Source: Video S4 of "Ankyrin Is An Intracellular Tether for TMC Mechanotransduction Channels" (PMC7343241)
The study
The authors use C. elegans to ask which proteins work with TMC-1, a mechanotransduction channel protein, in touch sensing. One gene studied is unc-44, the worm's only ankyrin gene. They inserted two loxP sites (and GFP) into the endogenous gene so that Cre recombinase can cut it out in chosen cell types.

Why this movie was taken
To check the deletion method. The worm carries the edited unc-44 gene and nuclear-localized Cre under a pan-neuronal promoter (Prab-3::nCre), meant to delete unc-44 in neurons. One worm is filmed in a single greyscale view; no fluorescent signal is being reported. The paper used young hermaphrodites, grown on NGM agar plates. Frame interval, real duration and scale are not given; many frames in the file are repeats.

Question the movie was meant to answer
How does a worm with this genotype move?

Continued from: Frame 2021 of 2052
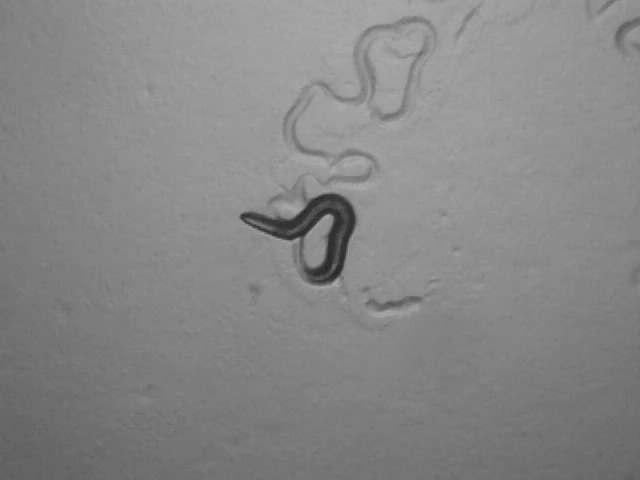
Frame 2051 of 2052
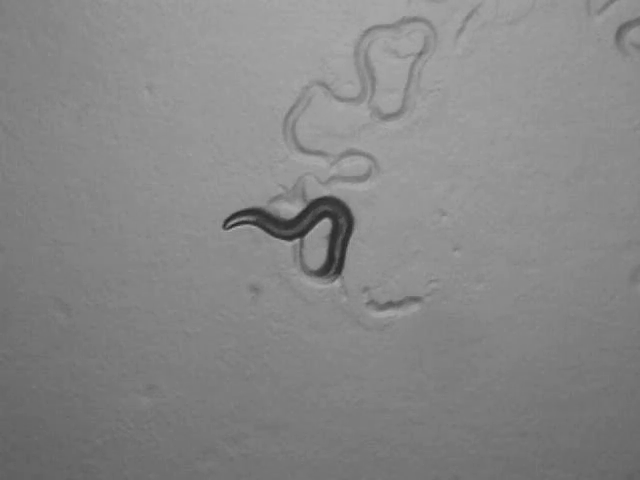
The worm ends the movie in forward crawling, with its head motor neurons switching sides on time. Head and neck muscles gradually bend the tip toward the same side as the large body bend, opposite to the shallow neck bend between them. The head moves onto unmarked agar, while the tail draws out of its groove by a similar amount, about 10% of a body length, at a fairly even pace. The neck bend nearly holds its place and the large bend slips inward only slightly, so the body is feeding through its own wave, and no new coil begins.

Across the movie, this worm keeps its muscle power, alternating bends and both directions of travel, but coils repeatedly and interrupts its progress. That is an uncoordinated pattern, not paralysis. Its body centre ends only about 0.7 body length from its start, whereas the companion worm, probably the no-Cre control, crosses several body lengths in a file of similar length, although it also makes some closed turns. The pattern fits miswired motor circuits after neuronal UNC-44 loss, but the movie shows neither wiring nor deletion, and only one worm of each kind is seen.

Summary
The worm's motor neurons bend the body alternately to its two sides, and passing those bends backward drives forward crawling. After a slow start, the worm advanced with relayed bends (frames 21–101), then slowed without stopping. It closed its head into one loop and a second, crawling through both (111–626), before switching bend side and leaving (626–711). Alternating head bends followed without coiling (721–971). A small withdrawal at 976 became a sustained reversal by 1236, with a loop formed from the tail end. Forward travel returned, ended in a tight head coil, and gave way to another reversal with a second tail loop (1236–1756). The worm then crawled out through a deep turn (1761–2021) and ended moving forward (2051). Measured against its old grooves, the body's centre moved about 0.7 body length overall and only about 0.15 after frame 721. Muscle power, wave propagation and direction switching were all present, but coiling repeatedly cancelled travel.

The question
The movie answers it well for this one worm: it moves actively but inefficiently. It crawls forward with bends that mostly hold their place on the agar (21–101, 626–711, 2021–2051), reverses (976–1236), slows, and coils at its head (361, 626, 1496) and tail (1236, 1756). That is uncoordinated movement, not paralysis. The companion movie, by file order the same strain without Cre, gives a comparison. That worm crawls in regular open S-waves, crosses several body lengths in a file of similar length, and its centre moves roughly five times as far per frame, if the two files share a frame rate. It also reverses and closes its head into a coil at least twice, so head coils alone do not mark the knockout. The lack of net travel and the tail loops do set this worm apart. The contrast fits the uncoordinated phenotype of unc-44 mutants and makes it likely that this is the Cre worm. Neither movie shows deletion, axon wiring or touch responses, and with one worm each and no time scale, absolute speed and cause remain open.

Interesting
1. The worm bends its tail inward and closes a loop while reversing (1236, 1756). In the companion reversal examined, the tail also left its old track, but the body kept an open wave and did not loop. Backward A-type motor circuits may be especially disordered. I am moderately sure of the pattern, but not of its cause. Optogenetic activation of AVA, with curvature tracking in several knockouts and no-Cre controls, would test it.

2. The worm makes deep turns toward opposite body sides: its three head coils (361, 626, 1496) curve one way, while the exit turn underlying 2051 curves the other way. Normal worms make both their omega turns and their deeper delta turns through the ventral side (PMC5030097), and the companion worm's two clearest coils curve the same way. Ventral bias may therefore be weakened here. I am moderately sure, assuming the worm did not roll. Tracking the vulva and imaging GABAergic commissures would test this.

3. The worm still ends some coils by relaying bends and crawling through them (626–711, 2021), as the companion worm does in one deep turn, so rhythm generation may survive while bend depth or turn frequency is poorly limited. This is a guess. Calcium imaging of dorsal and ventral muscle, plus deletion only in GABAergic or only in cholinergic neurons, could separate missing inhibition from excess excitation.

